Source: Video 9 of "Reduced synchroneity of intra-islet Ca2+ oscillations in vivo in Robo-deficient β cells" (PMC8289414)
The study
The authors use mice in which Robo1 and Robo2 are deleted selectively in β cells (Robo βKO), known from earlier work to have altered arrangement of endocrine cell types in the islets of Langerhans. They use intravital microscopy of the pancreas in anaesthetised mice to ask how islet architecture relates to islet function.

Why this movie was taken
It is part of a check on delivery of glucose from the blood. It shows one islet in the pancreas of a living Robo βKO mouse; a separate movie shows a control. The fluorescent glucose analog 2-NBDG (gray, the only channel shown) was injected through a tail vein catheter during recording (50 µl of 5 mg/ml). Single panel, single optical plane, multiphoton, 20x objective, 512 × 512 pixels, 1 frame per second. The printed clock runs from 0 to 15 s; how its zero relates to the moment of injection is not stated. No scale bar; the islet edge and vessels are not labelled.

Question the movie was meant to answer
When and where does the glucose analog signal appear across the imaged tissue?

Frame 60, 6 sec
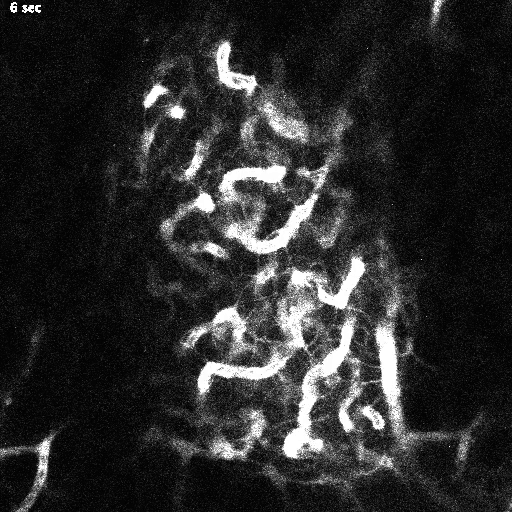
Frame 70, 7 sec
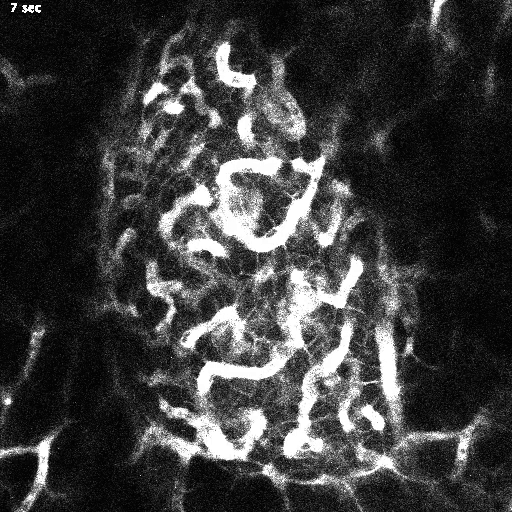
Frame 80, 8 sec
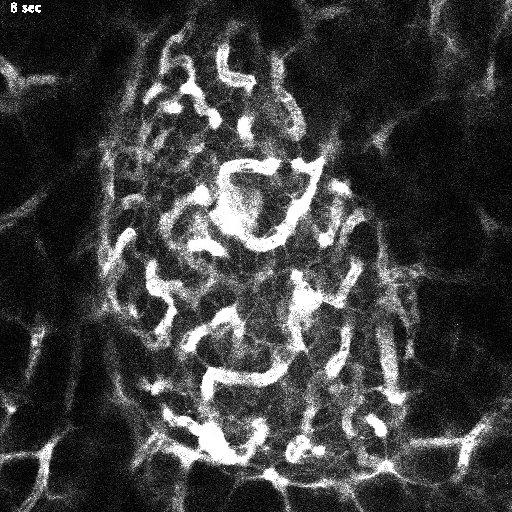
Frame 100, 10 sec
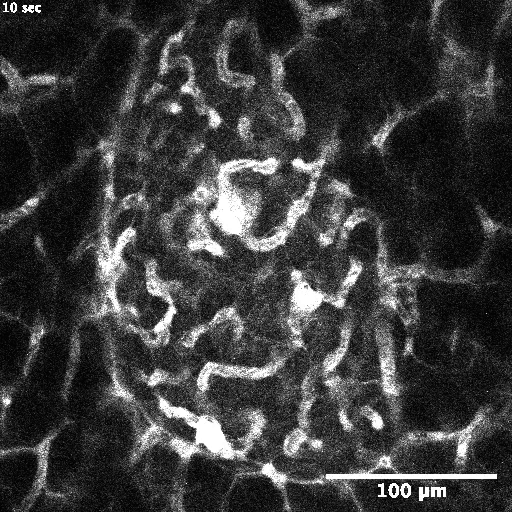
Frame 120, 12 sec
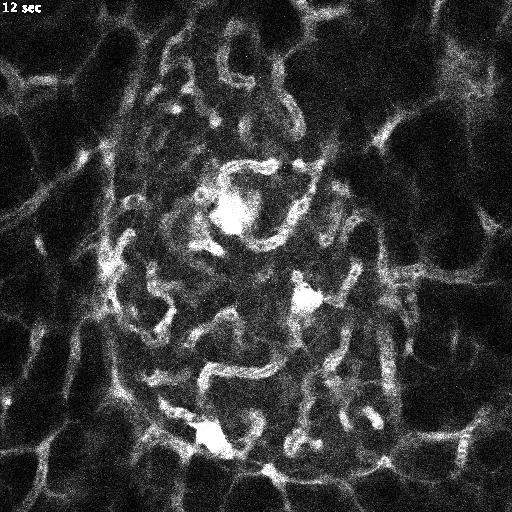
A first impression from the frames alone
Three wide segments fill late and stay saturated while attached capillaries wash out. Seen: the segments are hazy or only partly filled at clock 6, saturate by clock 8 and remain so to clock 15, while capillaries joined to them dim from clock 8. At least two lie well inside the islet. Inference: they may be collecting venules or steeply running vessels that receive pooled capillary outflow, so part of this islet may drain from the inside as well as through its border. Alternatives are slow-clearing side pools, a deep plasma column through the plane, or focal leakage. The one in the loop has a diffuse edge, which keeps leakage or out-of-focus depth open. Saturation hides their true time course.

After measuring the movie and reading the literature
Wide islet vessel pools, partly a clipping effect
After a fluorescent sugar is injected, three wide blood spaces in one mutant mouse islet stay bright while nearby capillaries dim, but clipping exaggerates this (one of the three holds its signal clearly when measured below clipping, one weakly and one not), and a normal islet shows similar pools.

A bolus of fluorescent glucose should light capillaries, overshoot, then settle as it mixes into the blood. Three wide segments in this islet look different: their cores stay at 98-100% of displayed maximum at 12-15 s, against a median of 59% at 78 other vessel sites, while attached capillaries fall markedly. The file holds only 16 real images.

The clipped display makes these three look more alike than they are. In unclipped pixels at their flanks, 1 of 3 clearly holds its signal (loop, 0.92 of maximum against 0.64 on the same rows), 1 of 3 does so weakly (end, 0.74 against 0.57) and 1 of 3 not at all (mid, 0.66 against 0.66). Cores of end and mid also shrink after 8 s. Lateness is similarly partial: 2 of 3 cores lag same-row vessels at 6 s, but only 1 of 3 flanks does. Across the islet, just 2 of 28 late sites are persistent, so late filling is no reliable sign of slow clearing.

Simple width is still not the whole story. If the pools were brighter copies of their neighbours, their cores would already be near 240 at 6 s; all three read 104-164, and all five control pools also fall below the prediction. That calculation assumes a late true brightness of 300. It suggests delayed or mixed filling, as in a vessel that gathers several capillaries, but a sluggish side pool would look much the same.

The control islet has similar pools: of five examined, two are late and slow-clearing below clipping, one is intermediate and two are weak. A large vessel at its margin, probably a vein by size and timing, follows a similar course. With one islet per genotype there is no evidence that Robo loss causes the pools. Focal leak is unlikely because the bright area does not spread.

What is seen: a few wide sites with persistent, partly clipped signal in two islets. What is untested: flow direction, depth, exit vessels and venous identity, and hence drainage from the inside. None can be tested with these files.

The paper averages small random circles and concludes that all areas see glucose at essentially the same time; in the passages read it does not discuss these segments. Fig. 6E shows them in one early still; its supplement concerns nerves. The nearest opened paper, PMC8142941, describes several dye-flow patterns in mouse islets, and PMC7333349 describes direct venous drainage in rat islets. This is a modest descriptive addition and mostly a warning about clipping.

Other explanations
1) Width/depth plus display clipping, about 40%. For: unclipped flanks of mid wash out normally (0.66 vs 0.66); end and mid shrink; width correlates with late/early signal (rho 0.29, p=0.007; control 0.55, p<0.001; clipping inflates this); all four persistent sites here are wide. Against: cores at 6 s are dimmer than geometry alone predicts (3 of 3); loop flank stays high; the wide first-filled right-edge vessel falls from 251 to 79.
2) Slow-clearing side pool or sluggish flow, about 10%. For: late and persistent loop/end. Against: attached vessels are perfused and pools fill in 2-3 s. Not excluded, and hard to separate from a collecting vessel here.
3) Focal leak, about 5%, mainly for loop (hazy edge, flank late 0.92). Against: area above 120 does not spread from 8 to 15 s (loop 2699 to 2406, mid 1723 to 1087, end 1963 to 1287); similar pools in a control.
4) Cell uptake of the analog, <3%: brightness arrives within 2-3 s in shapes continuous with lumens.
5) Motion/focus, <3%: shifts up to about 2 px.
6) Mutation effect: no support; control has similar pools, one islet per genotype.

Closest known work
Nearest opened: PMC8142941 (passages), review of islet microcirculation; reports that Nyman and colleagues saw all three proposed flow patterns in mouse islets with rhodamine-dextran, and warns that bulk dye hides the direction of individual vessels. Same: intravital dye in mouse islets. Differs: no persistent internal pools in what was read.
PMC7333349 (passages): rat islets with direct venous drainage versus exocrine capillary drainage. Differs: microspheres; does not place venules inside the islet in what was read.
PMC10378168 (passages): integrated, bidirectional islet-exocrine flow; 3D structure, red-cell tracking from earlier work.
PMC12321391 (passages): islet vessel leak and hemodynamics in obesity; not drainage.
Original Nyman papers were not found by the searches and not opened.
Left as new: only the description that a few wide sites per plane (two islets) differ in tracer kinetics from adjoining capillaries.

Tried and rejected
Repeated frames: counts use one image per second. Drift up to about 2 px. Raster timing: same-row comparison removed the lateness claim for mid. Leak: no spreading. Added after review: unclipped-flank test, which removed the persistence claim for mid and weakened end; geometry-only prediction, which pure width fails for the cores at 6 s; selecting sites by lateness or persistence separately, which showed that the two do not go together reliably. Width does not predict late filling (rho 0.21, p=0.06; control 0.17, p=0.21). Censored-normal estimates of clipped brightness are model-based and fail when nearly all pixels clip. Control pools were chosen by late brightness. Islet outlines were hand-drawn.

